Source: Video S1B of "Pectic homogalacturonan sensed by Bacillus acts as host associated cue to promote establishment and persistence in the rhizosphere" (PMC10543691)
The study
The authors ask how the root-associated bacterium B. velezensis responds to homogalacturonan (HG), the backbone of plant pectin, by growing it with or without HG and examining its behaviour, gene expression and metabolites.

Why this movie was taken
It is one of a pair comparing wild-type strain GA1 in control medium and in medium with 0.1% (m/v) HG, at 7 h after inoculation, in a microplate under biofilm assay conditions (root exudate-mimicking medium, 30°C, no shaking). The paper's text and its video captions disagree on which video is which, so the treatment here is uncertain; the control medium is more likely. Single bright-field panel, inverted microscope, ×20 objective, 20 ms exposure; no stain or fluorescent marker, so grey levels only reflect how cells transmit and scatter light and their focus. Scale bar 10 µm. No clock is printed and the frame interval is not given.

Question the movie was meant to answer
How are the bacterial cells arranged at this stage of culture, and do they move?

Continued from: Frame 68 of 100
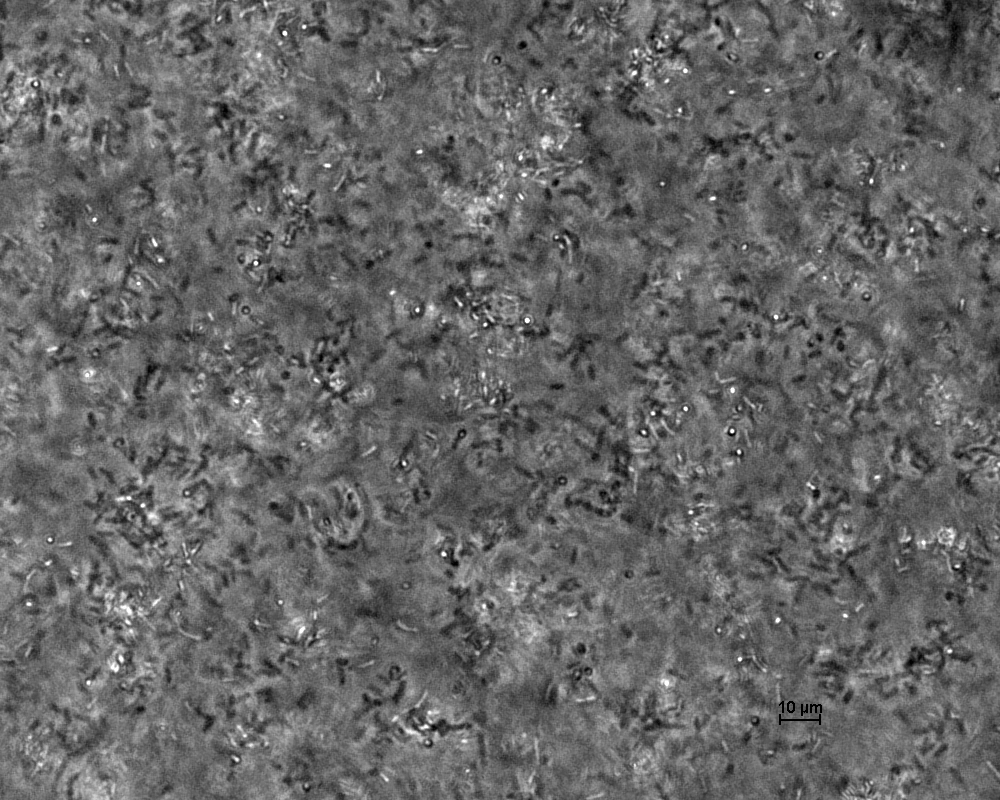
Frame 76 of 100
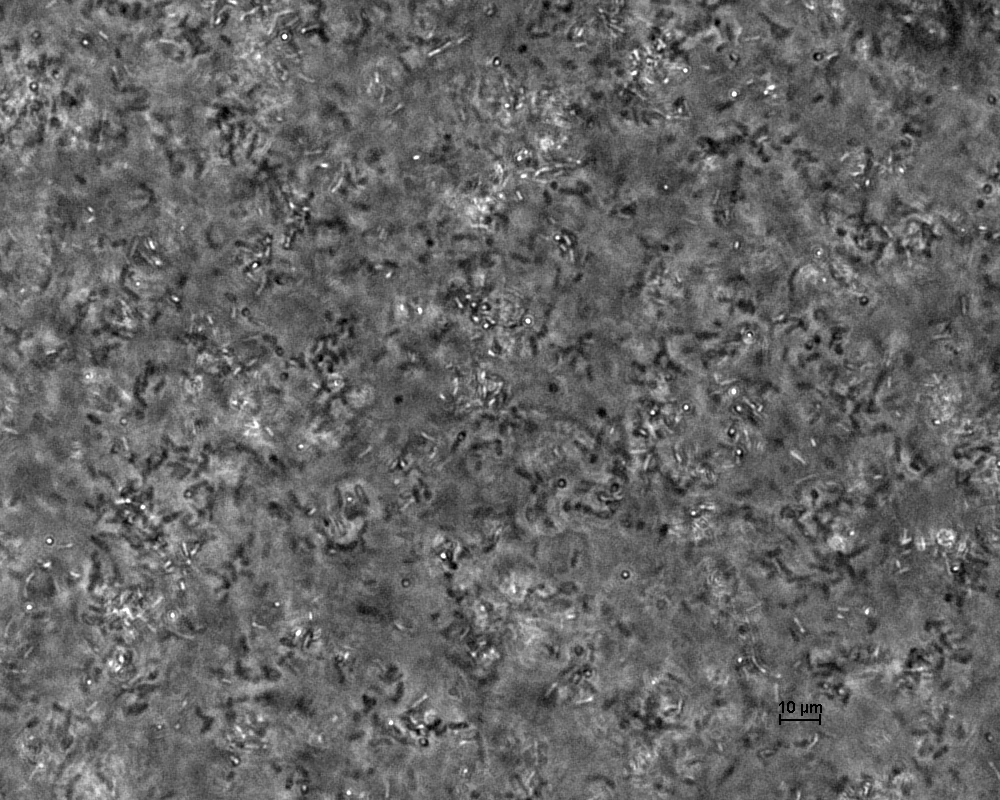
The anchored groups still hold while cells inside them keep changing posture. The ring-like group and crossed rods keep their arrangement. In the rosette the two upper rods stay clear and splayed, but one lower arm is no longer distinct by the end, probably because that rod has tilted or changed depth.

The oval group between the rosette and the centre changes most. Its nested curved outlines, which had been sharpening, break up over several frames into shorter streaks, and a round cell near its upper edge that had looked dark turns bright at the same site and stays bright to the end. A resident cell rising or tilting explains this better than an arrival, and the reversal strengthens my view that the outlines came from rods tilting or defocused cells passing above a held group, not recruitment.

Exchange continues around them. One round cell appears below the rosette midway and another in the gap above the oval group early on; both then hold their sites, consistent with capture by pole contact. Other round cells near the centre fade or leave. Arrivals and losses still roughly balance, so no biofilm growth is evident.

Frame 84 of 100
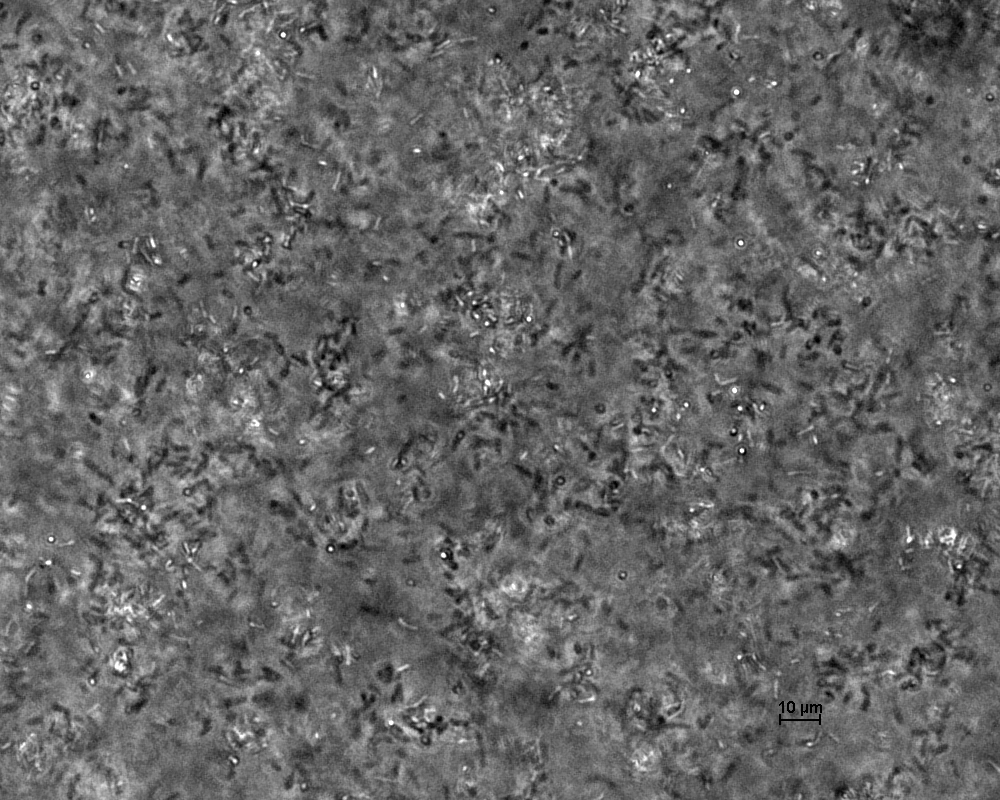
Anchoring still dominates, and tilting of held cells explains more of the change than cells joining or leaving. Above and to the right of centre, an isolated cell turns from a short oblong into a bright round spot within the first few frames and stays at that site, as expected of a live rod rising on one attached pole. Beside the persistent line of round cells, flat outlines likewise give way to a new round spot.

Capture probably also continues. A round cell appears at the lower edge of the oval group by mid-interval and remains, and another settles in the open gap above centre, though both could be rods entering focus. A round cell above the line leaves the focal plane early.

Below the line, a flat rod is replaced by one at a sharply different angle almost at once. Either one rod turned rapidly or another took its place, so active swimming remains unproven. No group clearly grows or disperses.

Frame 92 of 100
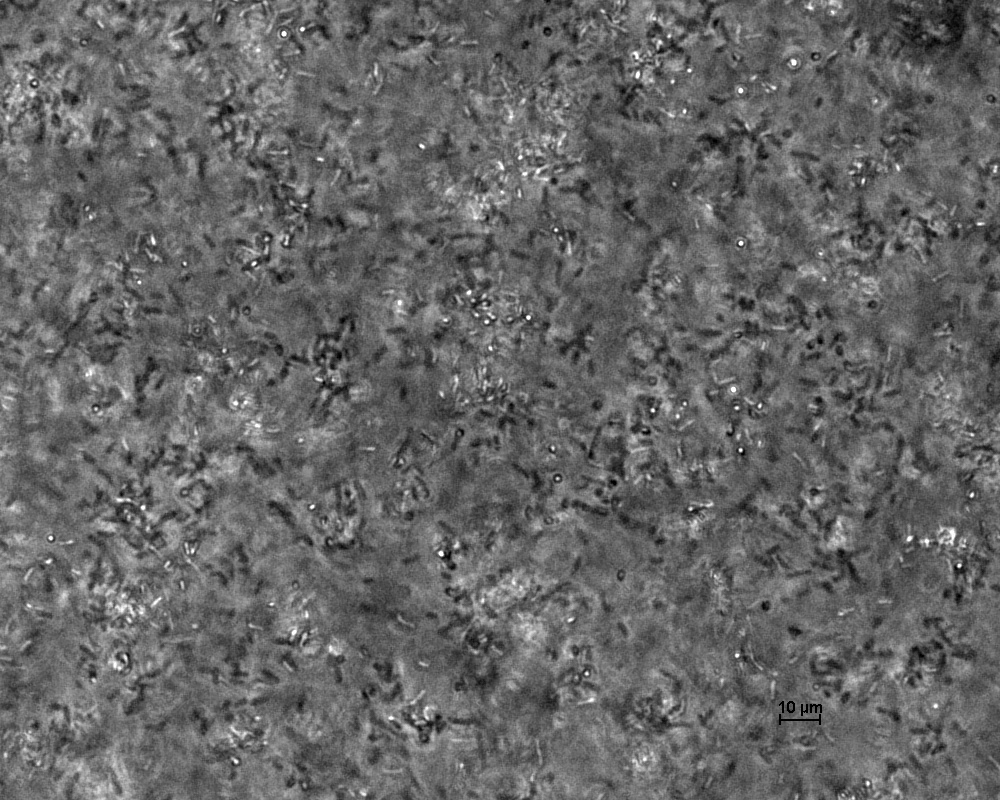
The anchored framework still holds, while rods within it tilt or swing. The crossed rods and the flat rod lying next to a round cell toward the far edge keep the same arrangement, so these contacts have lasted through nearly the whole recording. In the rosette the two upper rods stay joined near their base but have swung closer together, from about 45° apart at the recording's midpoint to about 30°, so this contact works as a hinge.

The round cell at the lower edge of the oval group loses its bright centre within a few frames, but a dark ring remains at the same place. The cell has therefore probably tilted or changed depth and not let go. Below this group, faint oblong outlines give way to a compact bright spot that then stays, probably a held rod rising on one pole. Above the rosette, a dark rod is replaced late on by a round cell at nearly the same site, by tilting or exchange.

Far beyond the round-cell line, another round cell appears only in the last frames, so arrivals continue. No group clearly grows or disperses.

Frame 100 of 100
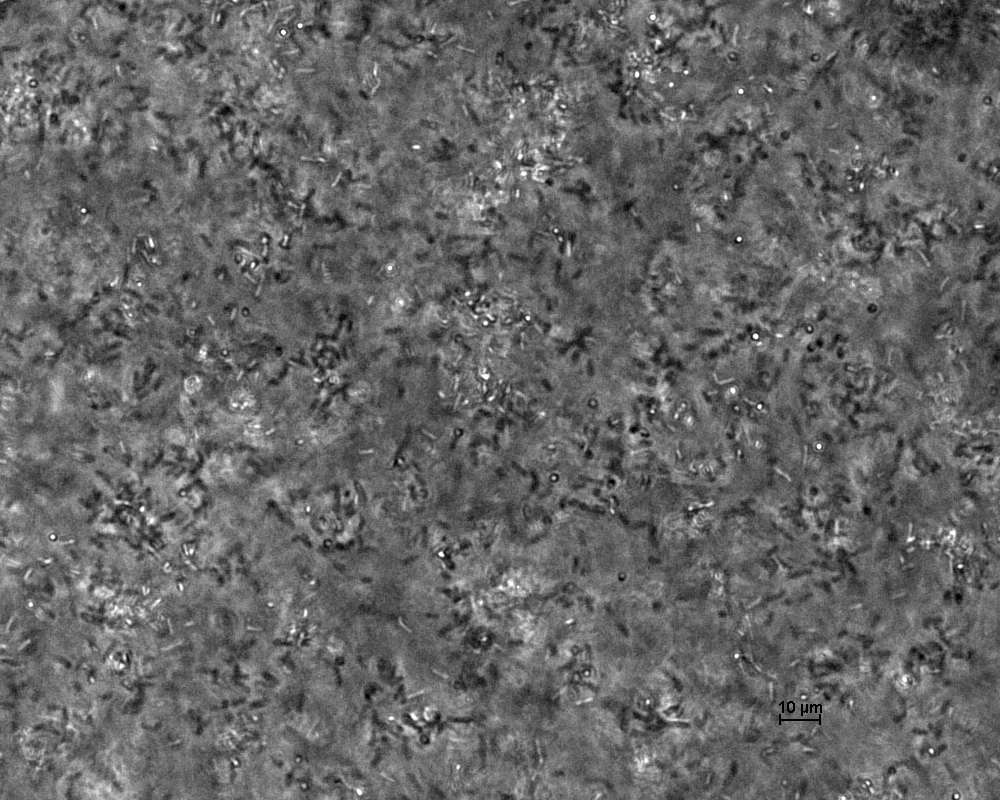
Anchoring outlasts turnover to the end of the recording: the rosette, the crossed rods and the round cell with its flat neighbour are all still together. At the oval group's lower edge the held round cell brightens midway and then dims again at the same site, as expected of a rod tilting or shifting slightly in depth. In the short row near the scale bar, the end rod now points well away from its first direction, having turned by about 50° over the recording while its end stayed at the joint.

Two new round cells appear in open areas right of centre, one partway through and one only at the end, so arrivals continue.

Overall, *B. velezensis* here forms loose, lasting groups of short rods within an exchanging population, without long chains or visible net growth. Held cells creep by only 1–2 µm over the whole movie, and neighbours within about 15 µm tend to creep together, so the groups are probably linked by matrix or direct cell contacts and not merely stuck cell by cell to the well. Flagellar swimming probably contributes to the exchange: a few free rods move about 1 µm per frame. Without a frame interval this movie cannot prove it.

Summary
*B. velezensis* GA1, 7 h into static culture, forms a crowded population split between anchored and mobile cells. Times can only be given as frames, because the interval is unknown. At frame 1, short rods of about 2–4 µm lie singly or in loose groups, pointing in all directions and at several depths. By frame 7 the groups held while many cells between them had changed, and this contrast lasted to frame 100. About 90 bright cells or cell ends can be followed through all 100 frames; such held cells wander only about 0.3 µm per frame and 1.5 µm over 80 frames, so they are confined but not rigid. Neighbours 4–15 µm apart move together more than chance allows. Many held cells pass between round and oblong at one site, so a round spot that vanishes is often a rod tilting and not a cell leaving: a far-edge cell and the lowest cell of the central line both do this between frames 41 and 51. No net growth or dispersal was evident; the area of dark rods stayed level. Pole contacts, attachment to the well or young matrix probably hold cells; none of these was labelled.

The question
Arrangement is fairly clear: single rods and loose, disordered, multilayered groups, without long parallel chains (frames 1, 51, 100). The cells do move, but unequally. A few free rods can be followed at about 1 µm per frame, one along its own axis (frames 1–7) and one turning almost every frame (frames 11–22), while most clustered cells only pivot. Flagellar swimming is the likely cause of the free paths, though Brownian motion and flow remain possible without a time scale. In the paired movie, rods look longer and more evenly scattered, and they rearrange faster: image similarity seven frames apart is 0.44 there against 0.69 here, if both used the same interval. Homogalacturonan is reported to repress motility genes and increase biofilm in this strain (PMC12598631), so this well would fit that treatment at least as well as the control, although earlier work found that it favours spreading (PMC8561381). With one field each and uncertain labels, the pair cannot settle the effect.

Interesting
1. Some rods appear held at one pole: one isolated cell right of centre stays near its site from frame 1 to 100 while changing between oblong and round, ending as a round spot from about frame 79. This could mean polar adhesion precedes flat attachment. I am fairly sure of tilting, less of adhesion. Fast z-stacks with membrane and flagellar labels, plus flagellar mutants, would test it.

2. Groups seem to be linked assemblies: close neighbours creep together, and the round cell with a flat partner keeps its geometry while the pair shifts by about 2.5 µm (frames 1–100). Matrix or cell contacts could join them; drag by the same local flow is the alternative. I am moderately confident. Dual *hag* and *tapA* reporters, with gentle flow or matrix-digesting enzymes, would test it.

3. Contacts between rods can hinge. A row of rods about 15 µm long near the scale bar persists throughout, and its end rod turns by about 50° without losing contact (frames 14–84); the rosette's two upper rods close from about 45° to about 30° (frames 68–100). The row may be a short chain of unseparated sisters, hence perhaps an early matrix producer. I am confident of the turning, unsure of the cause. Membrane staining for septa with a matrix reporter would decide.

